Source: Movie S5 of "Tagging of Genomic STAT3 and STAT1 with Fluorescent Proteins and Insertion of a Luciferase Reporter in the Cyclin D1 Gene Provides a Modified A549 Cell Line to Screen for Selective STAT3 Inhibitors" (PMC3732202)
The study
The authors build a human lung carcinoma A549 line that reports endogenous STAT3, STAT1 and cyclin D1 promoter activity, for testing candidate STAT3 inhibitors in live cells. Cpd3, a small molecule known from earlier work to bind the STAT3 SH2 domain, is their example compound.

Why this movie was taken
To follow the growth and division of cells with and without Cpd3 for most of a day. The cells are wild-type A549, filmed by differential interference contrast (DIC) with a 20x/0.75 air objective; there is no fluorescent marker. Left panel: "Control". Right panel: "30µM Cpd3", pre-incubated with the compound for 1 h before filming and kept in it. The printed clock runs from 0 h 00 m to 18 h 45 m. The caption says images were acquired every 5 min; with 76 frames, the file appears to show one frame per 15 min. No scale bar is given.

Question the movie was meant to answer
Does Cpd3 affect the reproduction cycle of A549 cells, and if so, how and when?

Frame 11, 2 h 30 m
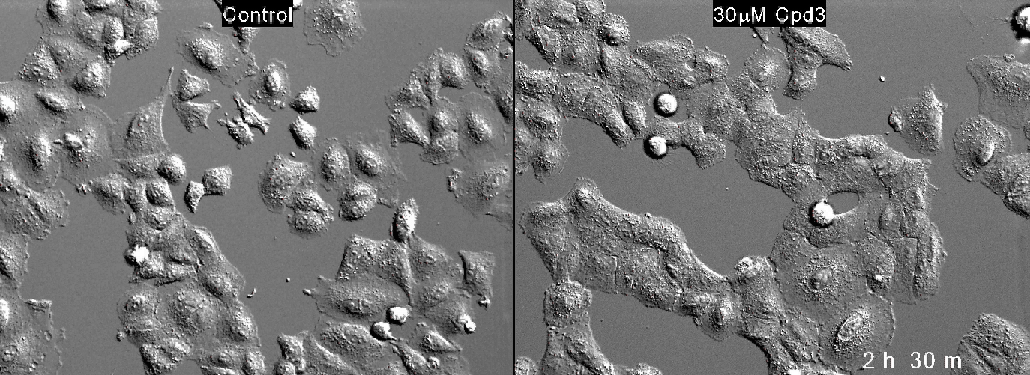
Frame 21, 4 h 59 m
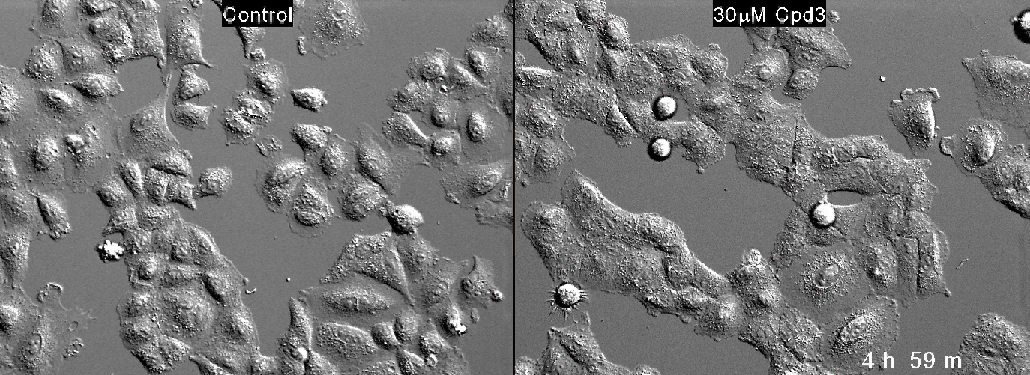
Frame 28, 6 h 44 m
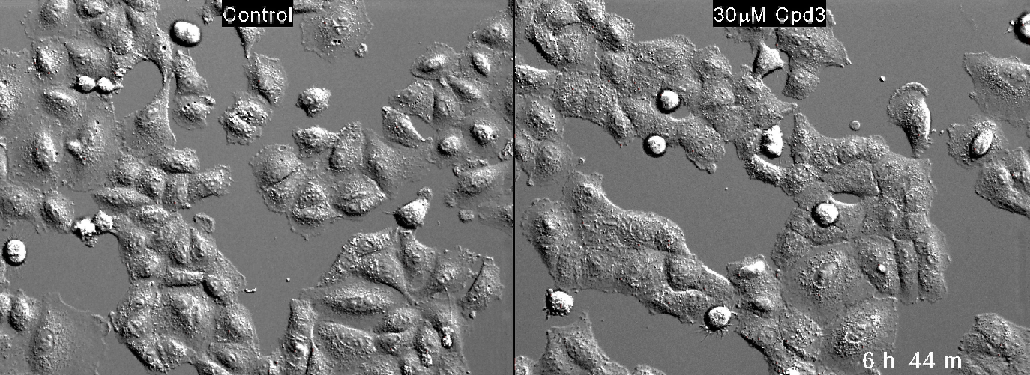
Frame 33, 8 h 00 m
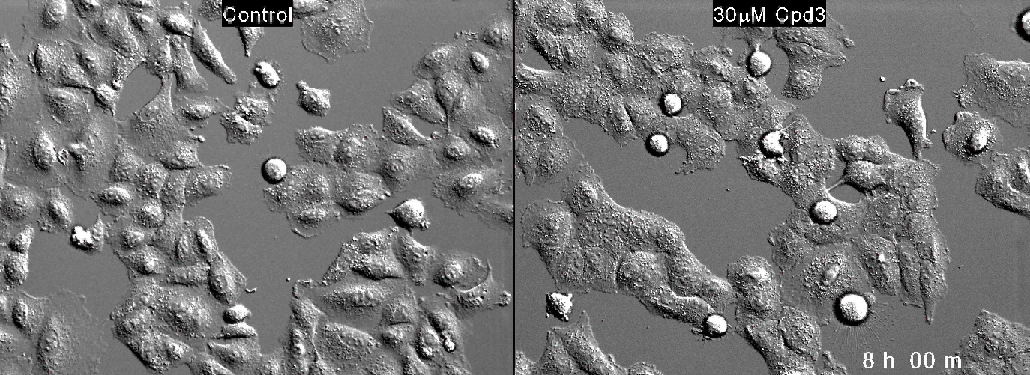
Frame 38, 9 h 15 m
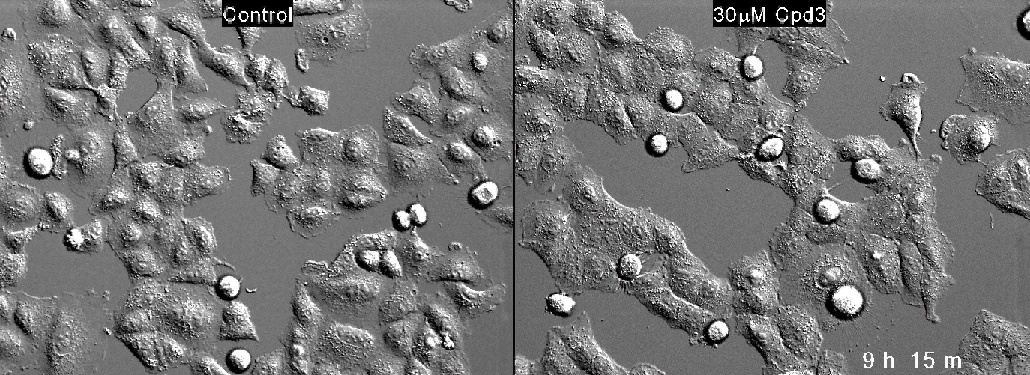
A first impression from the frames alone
A nominal STAT3 inhibitor holds cells in rounded mitosis, which a cyclin D1/G1 mechanism does not predict. Frames: after the division at about 0 h 44 m, treated cells round on retraction fibres but none clearly cleaves, and rounded cells accumulate to about fourteen. Control spheres usually become two daughters within 15 to 60 min. Knowledge: loss of cyclin D1 should slow passage through G1, not hold rounded mitotic cells. Inference: anaphase is withheld, by an off-target spindle or mitotic-kinase effect or by a non-transcriptional STAT3 role. DIC shows no chromosomes.

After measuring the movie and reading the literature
Claimed STAT3 drug freezes dividing cells mid-division
In one filmed field, 12 of 12 lung cancer cells that stayed round under 30 µM of a compound used as a STAT3 blocker had not split when filming ended, while 38 of 38 timed control divisions took an hour or less; the paper reports this freeze itself, but not why a drug thought to act earlier in the cycle would cause it.

What cannot be said first: this movie has no chromosome or spindle label, so neither the exact stage nor the cause of the hold is tested. It is one field per condition, scored unblinded.

Cells about to divide round up, align chromosomes, split and flatten. In the control half, 38 of 38 timed divisions went from sphere to two lobes in at most four frames (60 min), median 30 min. With 30 µM Cpd3, cells still round up on retraction fibres, but after one early division at 0 h 44 m, 12 of 12 in-view held spheres complete no split by the end, after at least 4.25 to 18.75 h (18.25 h by the stricter tracker onset). Two of the 12 change shape in the last three frames, outcome unknown. A further cell blebs at f22 and is probably dying. Drift and repeated frames do not explain the contrast.

Are the spheres mitotic? Probably. In untreated Movie S1, a cell of this DIC shape holds a Hoechst plate and divides by 48 min. One of the 12 treated spheres clearly shows a plate-like bar at the start; it fades by about f6 and does not return by f30, by loss of alignment or by rotation. The other 11 cannot be staged: whites clip, and a bar filter could not separate control spheres from early treated ones.

The first reader's observation is right but not new. The paper says cells became spherical and were "frozen" in metaphase after alignment, citing this movie, and Fig 7B plots the lost growth. It gives no hold times and does not address the mismatch: cyclin D1 loss and G1 arrest, cited in its Discussion, would reduce entry into mitosis, not trap cells inside it. A drop in late entries (0 against 12; p = 0.026, post hoc) leaves room for a second effect.

The off-target inference is plausible and untested. Cpd3 is a chalcone. The nearest opened parallel, chalcone PC2, held lung and breast cancer cells in mitosis for up to 14 h under DIC; IPP51 binds tubulin. Cpd3 was a weak STAT3 ligand when described. Against: phospho-STAT3 does fall at 15 µM here, apoptosis occurred in 3 of 3 STAT3-active and 0 of 2 inactive lines, STAT3 has a reported stathmin-PLK1 link, and no tubulin test of Cpd3 was found.

Overall: a real effect, already in the source, of a well-known kind; useful as a caution about reading Cpd3 growth data as STAT3 biology.

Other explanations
1. Non-transcriptional STAT3 role (STAT3-stathmin-PLK1): FOR, published link (abstract), phospho-STAT3 falls at 15 µM, apoptosis only in STAT3-active lines. AGAINST, that abstract describes centrosome clustering, not a 12-of-12 block. 0.25. Needs STAT3-null A549; not run.
2. Death or detachment rather than mitosis: FOR, 1 blebbing cell at f22, 2 late shape changes, no chromosome stain. AGAINST, smooth attached spheres on fibres, 1 with a plate-like bar. About 0.05 for the 12; likely for the f22 cell.
3. General toxicity or poor field: FOR, one field per condition. AGAINST, neighbours stay spread and motile to f76. 0.05.
4. Cyclin D1/G1 block as cause of the hold: FOR, reporter lowered (Fig 7A). AGAINST, G1 block lowers entry and does not hold entered cells. Under 0.05. It may add: 0 treated against 12 control entries after f59, versus 13 and 28 before (Fisher p = 0.026; post hoc, not per cell).
5. Vehicle effect: vehicle in the control not stated in passages read; untested, unlikely.

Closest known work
Nearest: PMC3732202 (source, opened): same cells and movie, states the freeze. What is left as new: the timing, and the unproved off-target reading.
PMC6274318 (opened, passages): chalcone PC2 in MCF-7 and lung NCI-H460, DIC live imaging; mitotic delay up to 14 h with spindle collapse, then blebbing death. Same phenotype and core; different compound, spindle stained.
PMC4546496 (opened, passages): chalcone IPP51 binds the colchicine site; prometaphase arrest with checkpoint on.
PMC2653189 (opened, passages): origin of Cpd3; STAT3 binding, phospho-STAT3, apoptosis; no mitosis or microtubule passage returned.
PMC9318074 (opened, passages): one scaffold, one compound giving tubulin/G2-M arrest and another STAT3/G1 arrest.
PMC5424153 (opened, but only references returned; abstract read): STAT3-stathmin-PLK1, found with Stattic.
PMC7948742, PMC4226690 (not opened; abstracts): Stattic acts independently of STAT3; picropodophyllin arrests mitosis independently of IGF-1R.

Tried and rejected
First brightness detector counted interphase cells; replaced. A bar filter for metaphase plates did not separate control spheres from early treated ones (p = 0.59), though it did differ from late treated ones (medians 9.9 and 8.4, p = 0.005; repeated frames of 11 cells, so not usable); it cannot say whether treated cells hold plates. The fixed-window gap-cell score rose again by f12 because the cell moved; the followed score does not recover. The late-entry drop (p = 0.026) is post hoc and not per cell. Daughters re-rounding at f22: rejected. Searches for Cpd3 or benzodioxane chalcones with tubulin gave no direct test.

